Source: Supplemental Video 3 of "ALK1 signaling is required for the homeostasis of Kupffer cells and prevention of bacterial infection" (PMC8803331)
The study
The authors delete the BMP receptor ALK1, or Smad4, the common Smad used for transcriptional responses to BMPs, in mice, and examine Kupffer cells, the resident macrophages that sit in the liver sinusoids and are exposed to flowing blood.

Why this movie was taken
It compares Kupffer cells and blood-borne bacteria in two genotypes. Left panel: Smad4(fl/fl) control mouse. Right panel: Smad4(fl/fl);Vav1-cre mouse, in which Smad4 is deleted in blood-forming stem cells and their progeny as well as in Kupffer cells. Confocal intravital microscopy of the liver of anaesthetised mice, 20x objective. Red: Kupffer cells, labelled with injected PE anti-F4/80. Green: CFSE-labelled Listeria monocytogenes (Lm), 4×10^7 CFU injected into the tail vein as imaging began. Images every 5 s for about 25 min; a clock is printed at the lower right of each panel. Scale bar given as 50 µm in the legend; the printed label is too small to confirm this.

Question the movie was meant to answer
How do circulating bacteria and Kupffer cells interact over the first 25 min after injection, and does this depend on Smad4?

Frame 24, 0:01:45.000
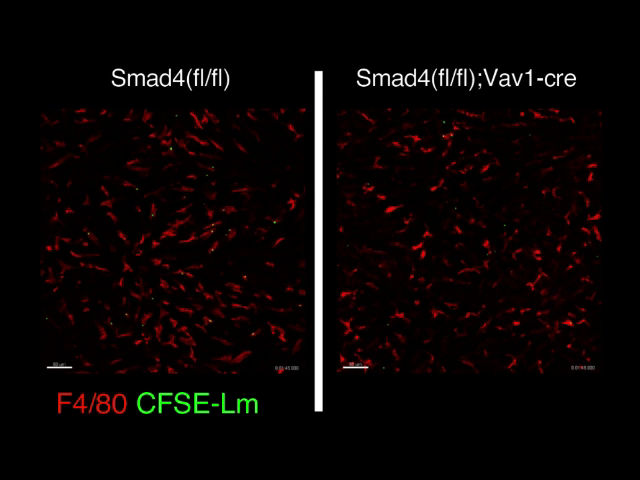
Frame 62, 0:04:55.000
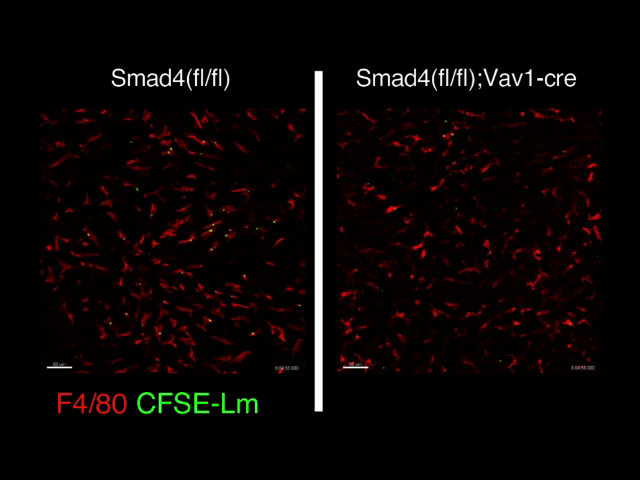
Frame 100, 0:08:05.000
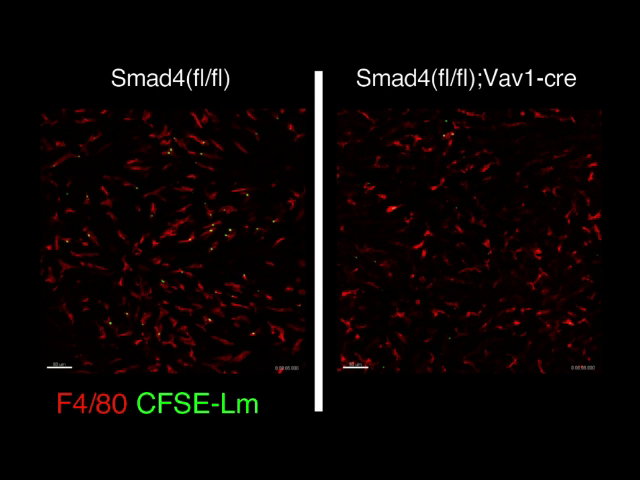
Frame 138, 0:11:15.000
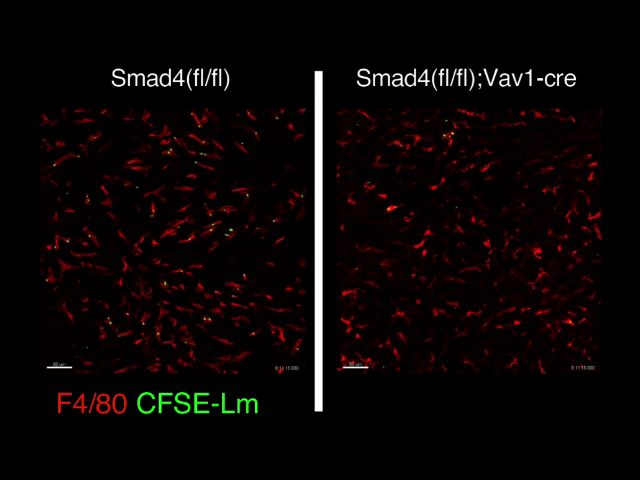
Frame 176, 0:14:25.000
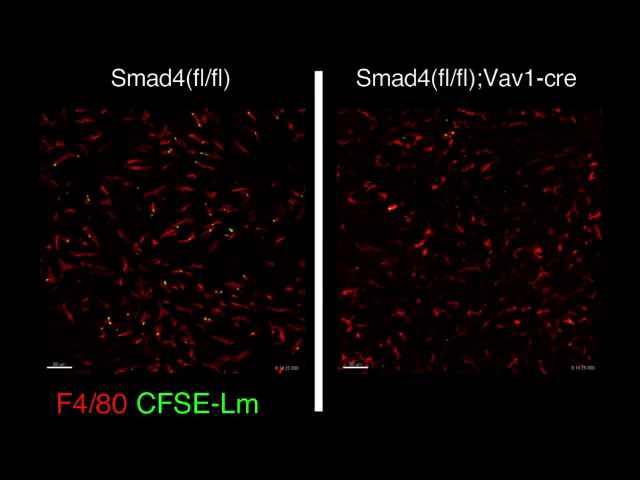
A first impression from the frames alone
One site keeps accreting bacteria and becomes a large CFSE-positive body mostly outside visible F4/80. Seen: by 1:45 this site holds one or two small points. From about frame 94 they brighten and enlarge, and by frame 154 they form a lobed bright body with a neighbour, kept to the end. Much of it lies beside F4/80 rather than over it, whereas most other retained bacteria overlap F4/80. Known from other work: platelets, neutrophils and complement can gather bacteria on or beside Kupffer cells. Inference: the first captures may make this spot stickier, as a platelet- or complement-assisted nucleus or a flow-stagnation point. Heavy loading of one macrophage that is partly out of plane or F4/80-poor is the main alternative.

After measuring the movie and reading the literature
One liver macrophage collects an outsized bacterial cluster
In a normal mouse liver, bacteria from the blood pile up in steps at the edge of one resident macrophage until they form a cell-sized bright body, most likely because capture is unevenly shared between these cells; whether early catches make a spot stickier was not shown.

Kupffer cells catch bacteria from flowing blood, and the source paper counts captures per field. Does one site in the control liver do something different, gathering bacteria into a large body outside macrophages?

What was not tested comes first: no z-stack, platelet, complement or neutrophil label accompanies these movies, so uptake and mechanism are inferred.

The growth is real. Green signal rises from zero to about 1,650 units by 16-19 min, then declines slightly. The body reaches about 52 um2, three times the median, without clipping or drift. Two gains were seen directly as bacteria arriving and fusing. Growth is roughly steady from 5 to 15 min and then stops; acceleration is not shown.

The location claim needs correcting. Before loading, 12 of 13 body pixels lay over a Kupffer cell's F4/80; at the end six did. The body began on a macrophage whose visible label receded. That fading is within the range of unloaded cells, and load does not predict it.

It is not unique. A second body lies along one cell in the same panel. Video 1's control has a larger one, which begins beside its cell and ends over it. Video 2's control has none, but its field changes too much late for a fair test. The paper's own Supplemental Figure 11A shows a single Kupffer cell packed with lobed, acidified bacteria at 1 h.

Load is uneven. Upward steps occur in 36 of 147 cells in the main control and 20 of 112 in Video 1, with variance three times the mean. But the detector also finds downward steps, 31 against 78 and 24 against 46; net of these the ratio is 1.9 in both. Unevenness stands, at reduced size.

Self-reinforcing capture is not established. Events within a cell are closer in time than permutation expects in the main movie and Video 1, also without the top cell (P=0.006 and 0.012). The result weakens at other thresholds (0.06 at 180; 0.15 at 90), and in Video 2 it mostly fails (0.40, 0.03, 0.08), losing significance after filtering. Flow changes, regrouping or focus would mimic it.

Best explanation: heavy loading of one ordinary Kupffer cell (75%). A sticky nucleus remains possible (20%). The nearest paper opened is the source, which reports capture per field and one loaded cell, but not unevenness between cells. Platelet nucleation on Kupffer cells is known by title only.

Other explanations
1. Sticky nucleus (first captures raise later capture, via platelets, complement or activation), 20%; it can coexist. UNTESTED: no platelet, C3 or depletion data. AGAINST: no clear acceleration at the site; fixed differences between cells, fluctuating flow, regrouping or focus give the same statistics; in Video 2 control the timing test fails at 90 and 180 (P=0.40, 0.08; 0.03 at 120) and at both thresholds after filtering (P=0.31, 0.11). In the main movie P=0.06 at 180; in Video 1 P=0.15 at 90. FOR: events within a cell are closer in time than a permutation with fixed totals expects: 40 against 53 frames, P=0.003 (main) and 35 against 45, P=0.02 (Video 1), at threshold 120. This survives removing the top cell (P=0.006, 0.012) and removing rises soon after a fall (P=0.006, 0.009). Hazard rises with prior count, which heterogeneity alone also gives.
2. Extra local supply or stagnation, 15%. Transit density near the site is low (19th percentile), against; its 6 neighbours are loaded (95th percentile), for. At 5 s per frame most transits are missed.
3. Neutrophil or other F4/80-negative carrier, 8%. Size would fit, but it is stationary and grew from single spots on a Kupffer cell. No Ly6G label.
4. Artefact, 3%. Drift and clipping excluded; slow focus change may add to F4/80 fading.
5. Load-driven F4/80 loss: not supported. This cell keeps 0.54 of its red, unloaded cells' interquartile range 0.52-0.96; rho +0.17 over 147 cells, +0.02 over 111.

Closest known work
PMC8803331 (opened), the nearest: same movies, capture per field, and one heavily loaded Kupffer cell at 1 h (Supplemental Figure 11A). Left as new: the time course of one growing body, and unevenness of load between cells, in 2 control movies.
PMC13722319 (opened, review): says platelets accumulate at infection sites and interact with Kupffer cells; the retrieved passages do not address inequality between cells.
PMC4972575 (not in the open collection, title only): Wong et al. 2013, nucleation of platelets with pathogens on Kupffer cells; closest to the sticky-nucleus idea, not compared.
PMC2703801 (not opened): heterogeneity of macrophage phagocytosis of S. aureus in vitro.
PMC4389265 (not opened): Kupffer cells sequester most circulating S. aureus.

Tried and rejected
Accelerating growth. Load-dependent F4/80 loss. High traffic near the site. General spatial clustering of loaded cells: rho 0.01 and -0.11. Gain against initial load: rho -0.04 and -0.23 in the main control, +0.22 and +0.17 in Video 1. Cell area as the cause of loading: rho 0.27 and 0.16, explains little. Step counts as clean arrivals: downward steps are 40% (31/78), 52% (24/46) and 80% (41/51) of upward ones in the three controls, so they are not. Video 2 as a third test: field changes by frame 180.

